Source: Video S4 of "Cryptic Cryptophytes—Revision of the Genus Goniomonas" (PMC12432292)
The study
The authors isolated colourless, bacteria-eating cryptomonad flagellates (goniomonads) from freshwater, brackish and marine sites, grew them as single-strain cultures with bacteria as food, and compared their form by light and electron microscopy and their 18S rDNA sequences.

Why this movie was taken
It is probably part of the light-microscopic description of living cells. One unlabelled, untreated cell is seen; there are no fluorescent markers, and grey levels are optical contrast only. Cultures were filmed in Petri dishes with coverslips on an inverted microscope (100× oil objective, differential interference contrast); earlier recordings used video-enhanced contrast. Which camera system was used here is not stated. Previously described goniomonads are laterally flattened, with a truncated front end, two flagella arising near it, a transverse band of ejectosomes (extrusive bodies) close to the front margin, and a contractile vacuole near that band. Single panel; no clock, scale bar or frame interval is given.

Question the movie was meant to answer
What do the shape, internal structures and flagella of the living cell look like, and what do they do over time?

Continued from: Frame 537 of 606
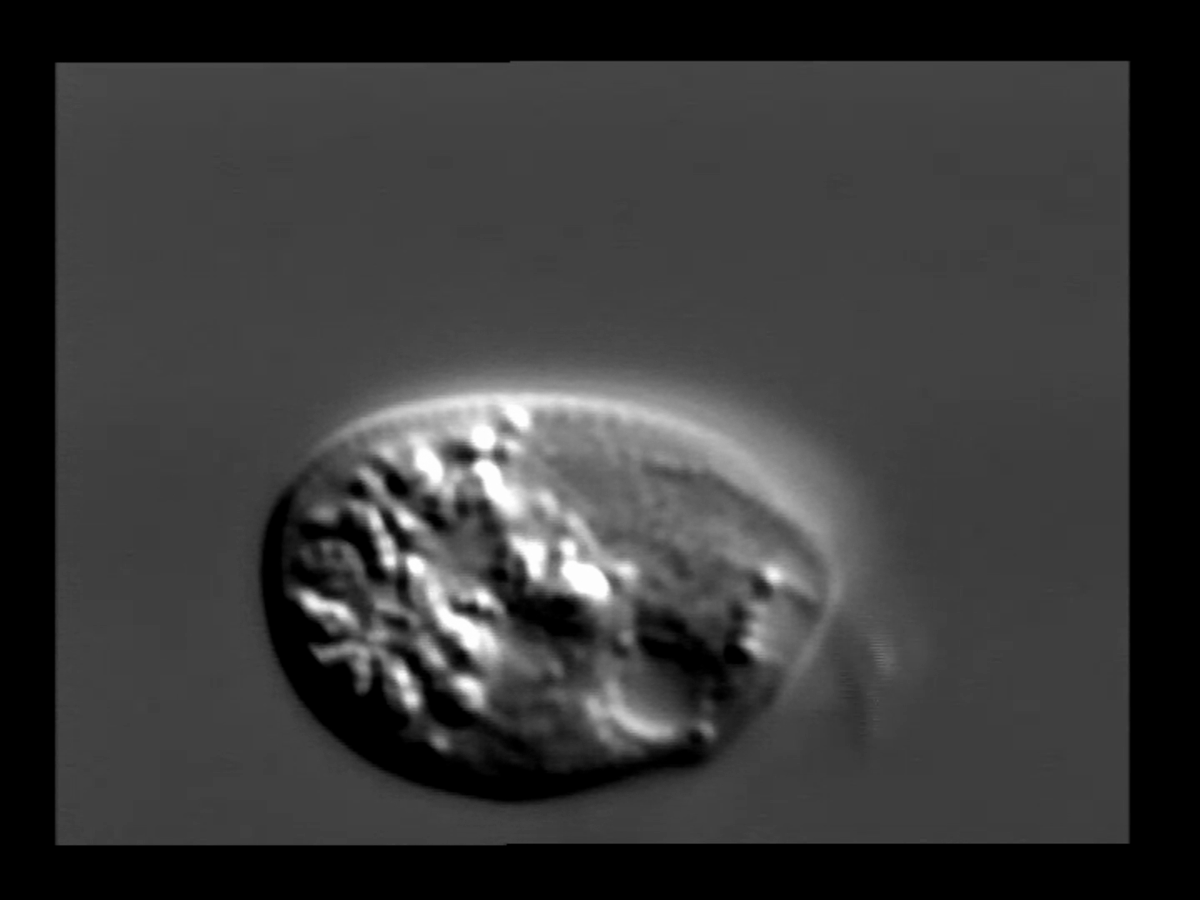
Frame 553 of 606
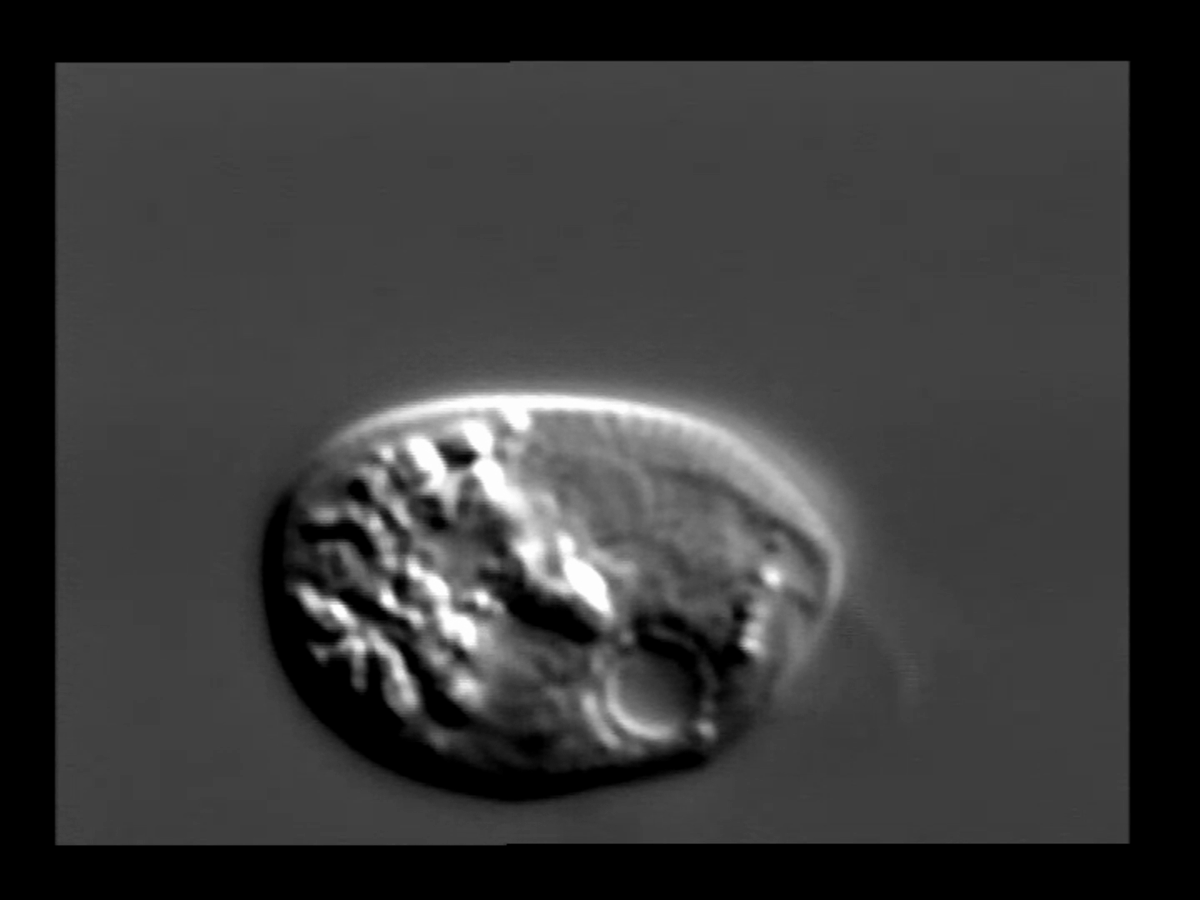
The goniomonad now shows a complete, round contractile vacuole at the site that emptied earlier, so it has gone from full through collapse to full again. The open crescent closes step by step into a sharp ring with smoothly shaded, watery contents. Its diameter hardly changes while neighbouring structures sharpen too, so the vacuole had probably refilled already and is now coming into focus; the filling itself was not seen. A second arc follows its rear side and small beads lie along its front side. These may be collecting vesicles or flattened compartments ready to feed it, although an optical fringe could contribute to the arc.

The clearer cytoplasm again contains a faint curved contour, possibly the returning nuclear edge. Along the convex margin, the beads become short, regular cross-striations, which fits repeated periplast or ejectosome units seen edge-on. The ejectosome band stays undischarged, and the flagellum keeps beating, ending as a faint curved filament ahead of the cell.

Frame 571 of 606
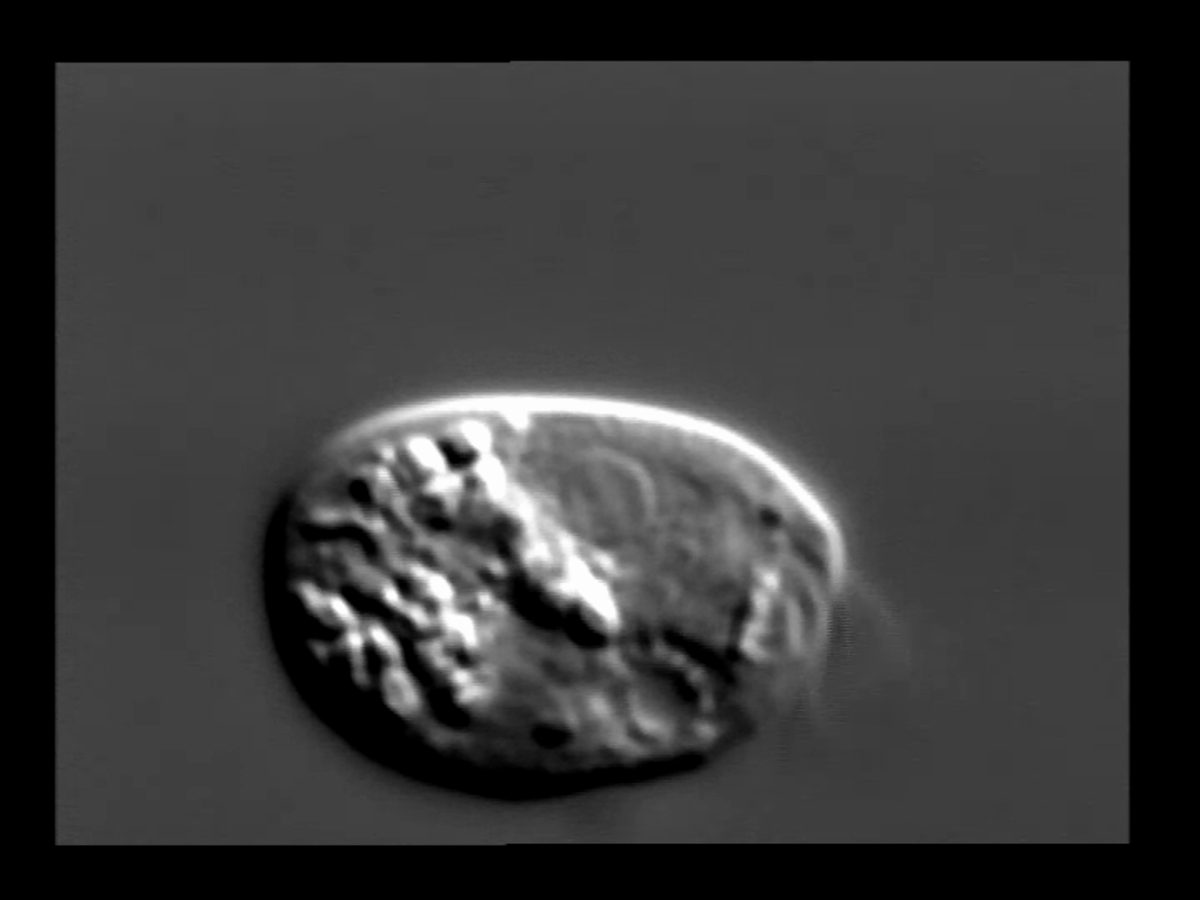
The goniomonad has very probably begun another round of water expulsion. The contractile vacuole keeps its size at first, then narrows step by step to about 70% of its former diameter. If it is roughly spherical, it has lost more than half its volume, but it is still a clear rounded space. Refocusing continues, as the outline and nuclear ring sharpen and the marginal striations fade, so part of the narrowing could be optical. However, the wall moves inward while the beads along its front side persist as a scalloped fringe, much as in the first collapse. This favours collecting vesicles that survive emptying and will supply the next vacuole. No pore is seen.

The nuclear ring now shows a rounded, partly double contour, which fits a nucleus or large nucleolus in the clear cytoplasm. The ejectosome band remains undischarged, with curved bands between it and the front edge, possibly the wall of a depression.

Two diverging filaments recur beside the front corner on the convex side, one longer and more curved. Their repetition makes two flagella more likely than one filament caught twice, though their separate bases remain unresolved.

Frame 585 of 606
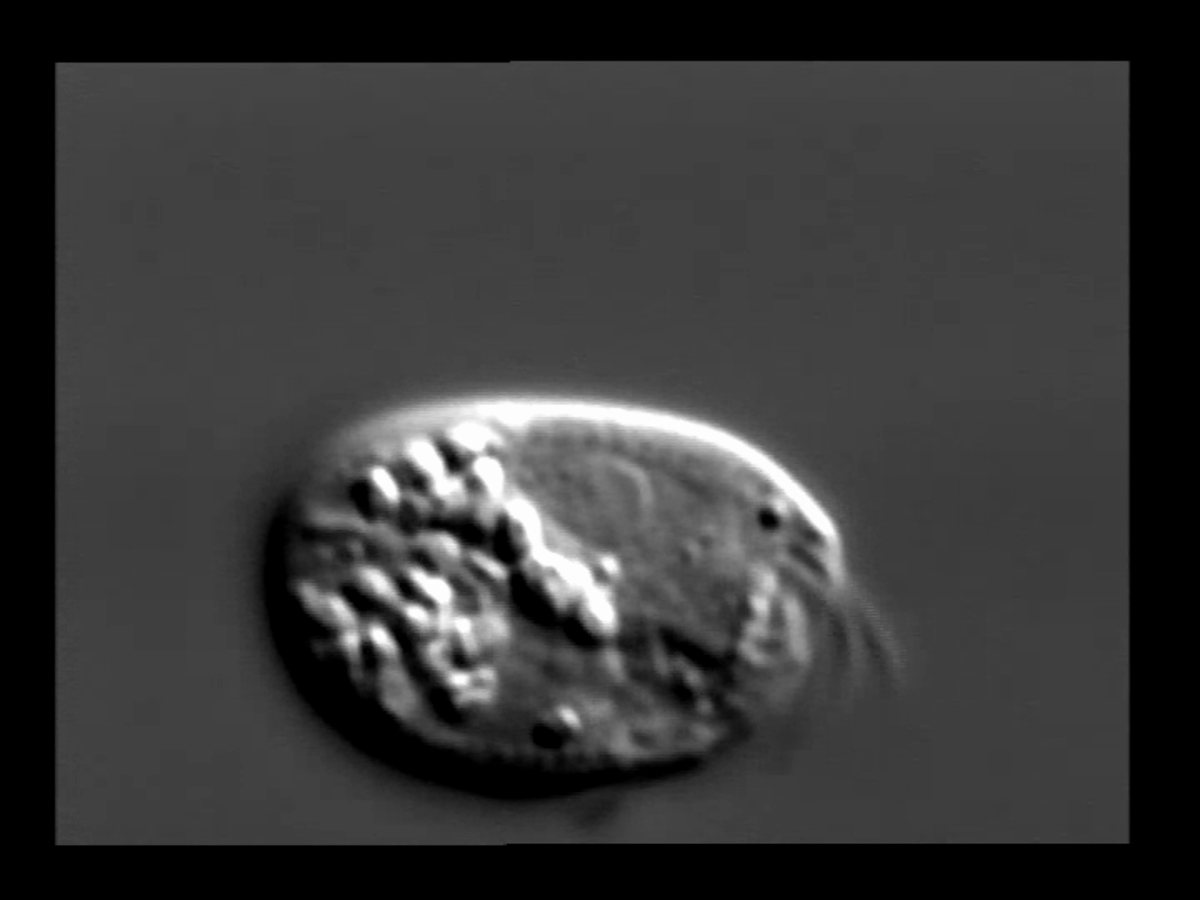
The goniomonad has completed its second visible water expulsion. The vacuole's remaining space is still clear early in the interval, flattens and narrows past the middle, and is lost as a distinct cavity toward the end, leaving a scalloped cluster of small compartments, as after the first collapse. Focus is still changing, but the nearby ejectosome band and part of the nuclear contour remain visible, so real emptying is the better explanation. The surviving fringe supports the idea of collecting vesicles that refill the vacuole, although no new filling is seen yet.

The dark body near the vacuole-side margin gains a bright flank and the one near the front corner on the convex side sharpens, so both are probably compact refractile granules coming into focus. Rear inclusions become crisper without clear travel, and fine beads return along the vacuole-side margin.

The flagellar beat ends as several curved filaments fanning out beside this front corner, near short oblique bands that may mark the insertion depression. Two flagella, each caught more than once, would explain the fan, but their bases remain unresolved.

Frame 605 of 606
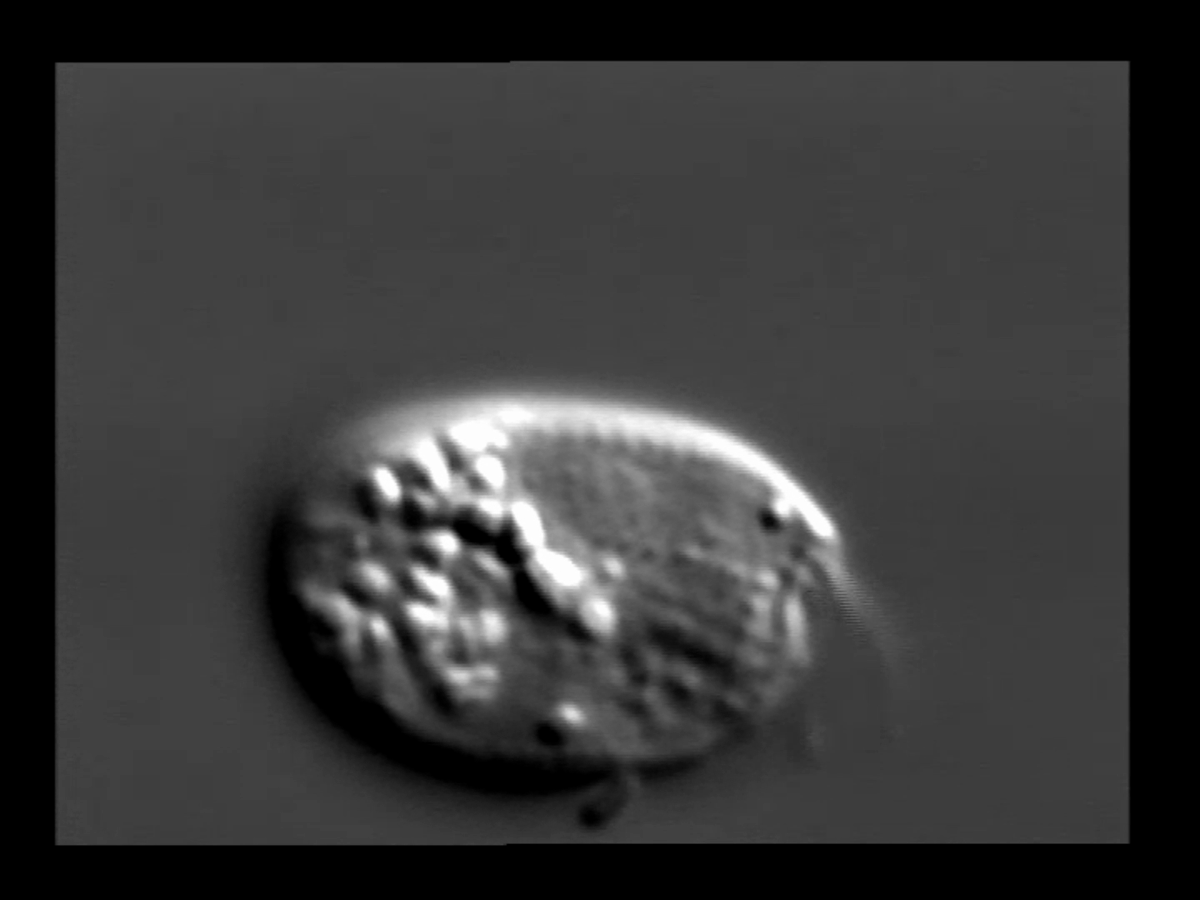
The goniomonad is probably between vacuole cycles: no large round space has re-formed since the second expulsion, and small compartments persist at the site. Refilling is not visible, and the moving focal plane limits this judgement.

As the nuclear contour fades, several closely spaced, roughly parallel lines gradually emerge in the front half, running toward the truncated end, and regular beads return along the convex margin. The focus has probably passed through the cell toward its other flattened face, so these may be longitudinal periplast ridges there; internal fibres remain possible. The refractile bodies change outline in place, again without evidence of streaming.

Just outside the vacuole-side margin, a small dark body with a short, curved connection to the cell sharpens steadily. It was already faintly present, so it is possibly an attached bacterium or debris rather than something newly released; no ingestion is seen. The flagella keep beating from the front corner, with a distinct curved filament appearing late, but two separate bases are never resolved.

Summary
This goniomonad balances its water with a contractile vacuole while its flagella beat at the front and the cell stays in place. The vacuole was full at frame 1, began to shrink clearly at about frame 87, lost most of its width by about 105 and was gone by 135, leaving small compartments that slowly remodelled under steady focus until about frame 229. The focus then left the cell, so filling was not followed directly. Frames at similar depth still bracket it: small compartments at frame 259, a broad, smooth body at 455–475. Under near-steady focus the blurred patch at the site also brightened between about 325 and 441. A complete round vacuole was in view by frame 553. It began to narrow at about 559, was about 70% of its diameter at 571, was lost between 579 and 585, and had not re-formed by 605. The surviving compartments are probably vesicles that collect water for the next vacuole.

Probable food vacuoles and reserves crowded the rear half with little sign of streaming; their apparent fusions and splits mostly followed focus. Around frames 239–321 the surface showed beaded lengthwise lines and a probable central ridge. The probable ejectosome band did not visibly discharge, and no prey capture was seen.

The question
The movie answers the question partly. Shape and internal layout are clear: an oval cell with a truncated front (frames 501–537), a grain row that is probably the ejectosome band (239, 537), a possible nucleus or nucleolus (1, 571) and rear refractile bodies (1, 605). Flattening is not shown directly. The contractile vacuole's behaviour is well supported by two collapses (87–135 and 559–585), although the second overlaps refocusing. They begin about 470 frames apart, which is one cycle if none was missed out of focus. Flagellar beating is clear and seems to start beside the front corner on the convex side (139–227, 585–605); the filament beside the vacuole-side corner at 459–501 is probably an outer part of the beat. Two diverging filaments (553–585) make two flagella likely, and the cell in the paper's Video S3 shows two filaments arching across the front from one corner, but here separate bases, lengths and beat pattern are not resolved. Without a clock or scale bar, the cycle in seconds and absolute sizes cannot be given.

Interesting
First, the vacuole gives way twice to a scalloped cluster of small compartments instead of disappearing outright (frames 135, 585). After the first collapse these reshape gradually while the nuclear ring stays steady (139–225), so a lasting collecting system could rebuild the vacuole each cycle, though folded old membrane is possible. I am moderately sure. Fixed-focus filming with a membrane dye, at several salinities, and serial-section electron microscopy of full and empty stages would test it.

Second, regular beads line the convex margin (239, 553) and at least three lengthwise lines run along the flattened face (273). They could be small ejectosomes along periplast plate borders or ridges. The pattern is secure, its identity is not. Scanning and thin-section electron microscopy of the same strain, and provoked discharge, would distinguish these.

Third, a small dark body with a short, curved connection sits outside the vacuole-side margin (605). It could be an attached bacterium, debris or material from the cell. A faint blur at the same place from frame 1 suggests it was there throughout and only came into focus late. I am unsure what it is. DNA staining and longer filming would show whether it is bacterial and whether it is eaten.

